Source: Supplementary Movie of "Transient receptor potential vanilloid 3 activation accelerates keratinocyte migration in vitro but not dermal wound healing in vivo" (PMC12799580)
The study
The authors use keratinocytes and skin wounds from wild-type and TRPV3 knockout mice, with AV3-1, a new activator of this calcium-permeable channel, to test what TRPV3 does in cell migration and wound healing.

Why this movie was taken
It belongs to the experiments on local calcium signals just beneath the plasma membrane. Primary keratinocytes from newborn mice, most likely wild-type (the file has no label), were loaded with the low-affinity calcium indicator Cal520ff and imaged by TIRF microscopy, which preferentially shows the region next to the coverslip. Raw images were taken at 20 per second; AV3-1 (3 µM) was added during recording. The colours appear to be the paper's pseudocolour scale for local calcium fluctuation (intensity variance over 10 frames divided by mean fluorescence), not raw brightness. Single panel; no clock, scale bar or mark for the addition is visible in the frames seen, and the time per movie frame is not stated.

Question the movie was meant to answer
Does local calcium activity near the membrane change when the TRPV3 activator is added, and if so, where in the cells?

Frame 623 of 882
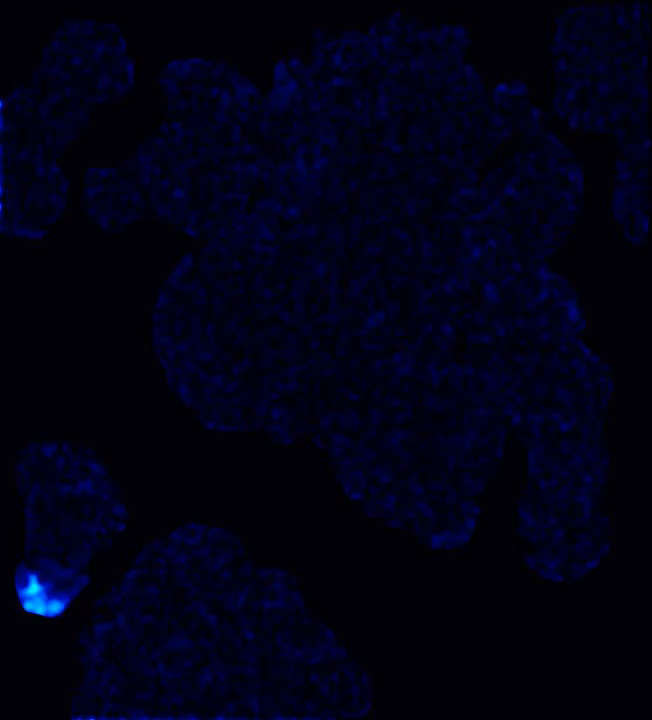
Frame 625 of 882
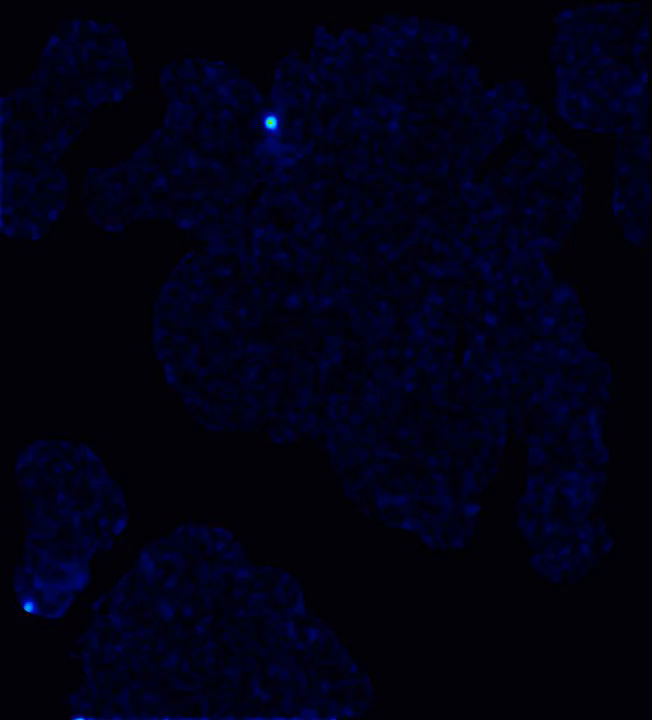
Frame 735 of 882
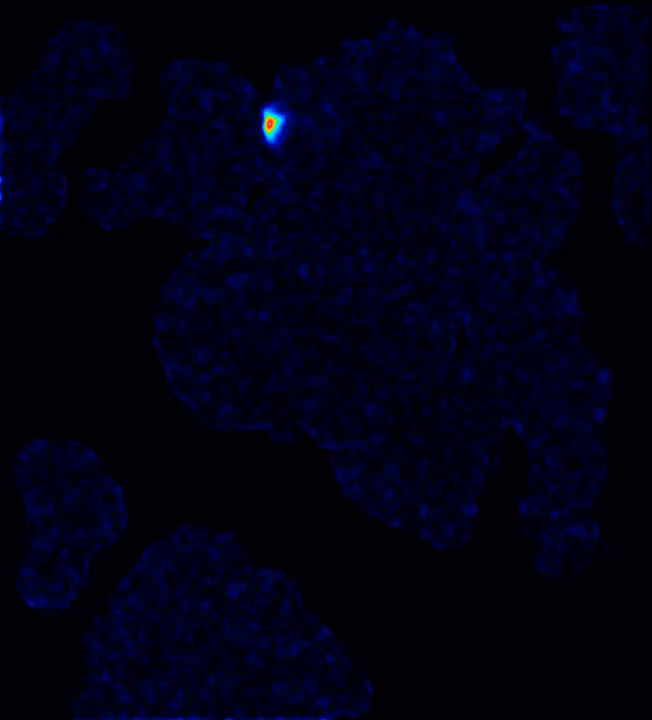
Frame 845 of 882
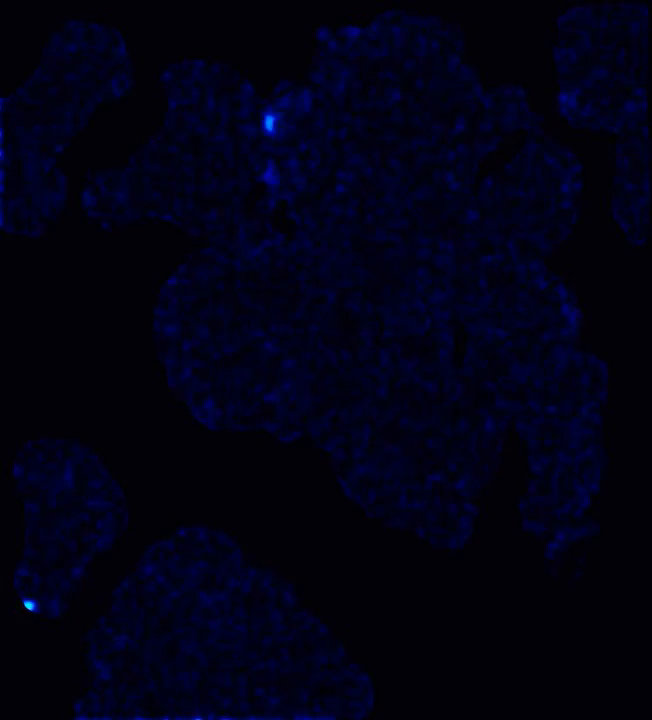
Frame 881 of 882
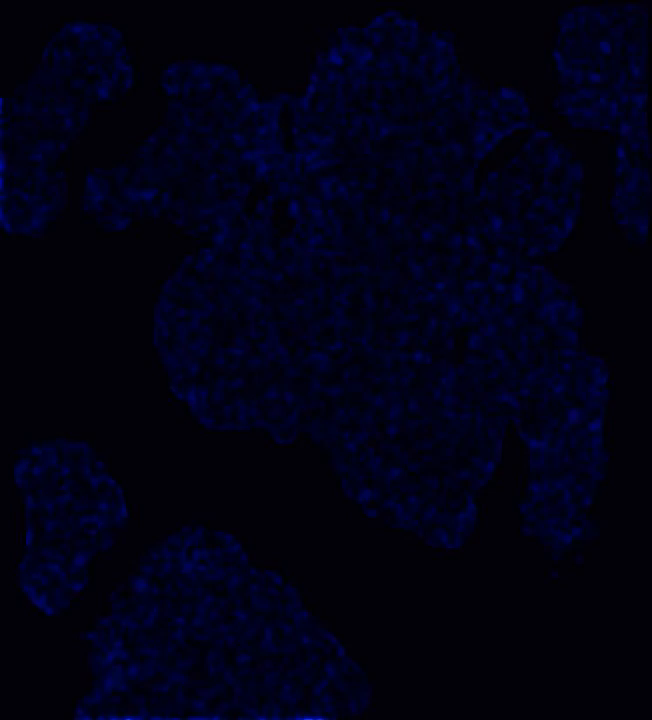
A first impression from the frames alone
A cell re-covers territory it had vacated as it shows the only near cell-wide calcium event. Seen: this end of the island had narrowed by 478-604. At 621-623 the corner abruptly widens towards its frame 1 footprint, intense corner signal is followed by patchy activity that stops near mid-island, and a corner focus persists on and off to 851 while the bulge later withdraws. The notes treat this as a new bulge; comparison with frame 1 suggests it may be re-contact with old ground. Inference: fast re-attachment or a bleb could open mechanosensitive channels, or a calcium burst could trigger protrusion. Cytoplasm entering the TIRF layer could inflate the signal at the moving edge, but less easily across membrane that was already in contact.

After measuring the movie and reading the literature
Cell outline jumps back outward during calcium bursts
When calcium bursts begin at one end of a skin cell, its shrunken outline in the movie jumps back towards its original shape, and the same kind of jump accompanies about half of the edge calcium events in this movie, so it may be brighter dye revealing a faint edge rather than the cell regrowing it.

What cannot be tested comes first. The movie is a masked variance map; without raw fluorescence or an inert dye, I cannot prove whether membrane moved.

What is seen: one pole of the lower-left keratinocyte narrows slowly until frame 619, then gains 449 px in the next decoded frame, as intense calcium signal appears at its corner. Earlier changes never exceeded 147 px. Most of the gain (545 of 615 px) lies inside the frame-1 outline. The lobe later narrows, widens again around 770-800, and narrows after corner bursts stop. No other cell steps at 621, so focus and lighting are excluded.

Two parts of the description fail. At peak only 18.5% of the island is elevated, essentially the lobe, so the event is not near cell-wide. And it is not unique: 11 of 20 edge calcium onsets in this movie widen the local outline, against 0.75% of 2,000 quiet control windows. These are onsets at recurring sites in one movie, not 20 cells.

Of those 11, seven do not stay wide. At the top edge the outline swells from 2,298 to 3,369 px with flashes and is back at 2,345 within four decoded frames. Lamellae do not normally travel microns out and back that fast. The likely reason is that the displayed edge is where dye brightness crosses a cutoff: bleaching hides thin lamella, calcium reveals it. The passages read do not describe the mask, so this is inferred.

The remaining four, including the corner, stay wide in quiet frames. The top edge also stays near 3,000 px or more from about 757 to 829 with few flashes, and the lobe's left flank widens slowly at ordinary variance. Nine of 20 onsets do not widen the outline at all, including two later ones at the corner. A jitter test meant to separate brightness from movement was inconclusive. A calcium plateau invisible to variance would explain the sustained cases; genuine spreading would too. I put a brightness contour at about 55%, real re-spreading at 28%, a bleb at 6%. Attachment opening mechanosensitive channels has little support: the outline is at baseline until the calcium frame, and order within a bin is unresolvable.

The paper shows this event as the white corner patch in Fig 2C, presented as leading-edge sparklets; I found no discussion of outlines. The nearest known work links PIEZO1 in keratinocytes to edge retraction; TRPV4 work links calcium to protrusion. What would be new is re-expansion to old ground during TRPV3 activation, in one cell and unproven. The practical lesson is that outlines in this movie should not be taken as cell edges without the raw recording.

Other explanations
1. Real re-spreading or re-contact of the lobe into the TIRF layer, coupled to calcium (about 28%). For: sustained in 4 of 11 widenings; lasts tens of seconds; slow flank growth; the rest of the island also widens later (about 12,500 to 13,300 px by 671-681); second cycle at 767-801. Against: 2-3 um within one displayed step; the first widened frame already carries calcium; 7 of 11 widenings elsewhere are brief. A mixture (instant brightness jump, then real spreading) is included here.
2. Bleb (about 6%). For: speed and local calcium, as in expanding blebs (PMC7817837). Against: stops near the old outline, stays wide about 20 s, flanks widen away from the focus.
3. Re-attachment opening mechanosensitive channels, the first reader's order (about 4%). Against: 617-619 outline is at baseline; order within a bin is not resolvable. Channel identity is untested.
4. Halo, smoothing or video compression alone (about 7%). For: coloured speckle and more overshoot in flash frames. Against: the wide outline persists in frames without a bright focus.
Noise and field-wide drift: excluded for the 621 step.

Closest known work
Nearest: PMC8577841 (Holt 2021; opened, passages read): PIEZO1 calcium flickers in mouse keratinocytes with Cal-520 and TIRF, and PIEZO1 enrichment linked to local RETRACTION. Different channel, opposite direction of edge change. Left as new, if real: re-expansion of a lobe to its old outline with an edge calcium burst during TRPV3-activator treatment.
PMC12799580 (source; passages read): same event shown as sparklets; no outline analysis found.
PMC11974816 (TRPV4 preprint; passages read): TRPV4 calcium influx promotes lamellipodial protrusion; images soluble mCherry alongside GCaMP, the control missing here.
PMC6685976 (Ellefsen 2019; passages read): Piezo1 flickers mostly at the periphery, traction-driven; no re-spreading in passages read.
PMC7817837 (passages read): calcium high in expanding blebs of DLD1 cells; different cell and structure.
PMC4421034 (review; passages read): local calcium pulses tied to cycles of protrusion, retraction and adhesion.
PMC6135987 (search hit, not opened): adaptive thresholding of calcium movies.
Seven searches found no report of this exact event; that is not proof of absence.

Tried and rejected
Focus or illumination step: rejected, other cells show no step. Noise: rejected, the step is about three times the largest earlier change and z>3 is rare in controls (0.75%). Edge-jitter test of brightness against movement: inconclusive. Finer ordering of edge and calcium: even frames not decoded and each bin pools 0.5 s. Mask-fragment count: uninformative (1-4). First figure-to-movie mapping was wrong in y and found no spots at several sites; corrected in a check. First array script ran out of memory. The lobe could not be separated from its touching neighbour before about frame 240. My first draft called the top site a clean reversal; the later sustained top widening (749-829) limits that and is now counted.

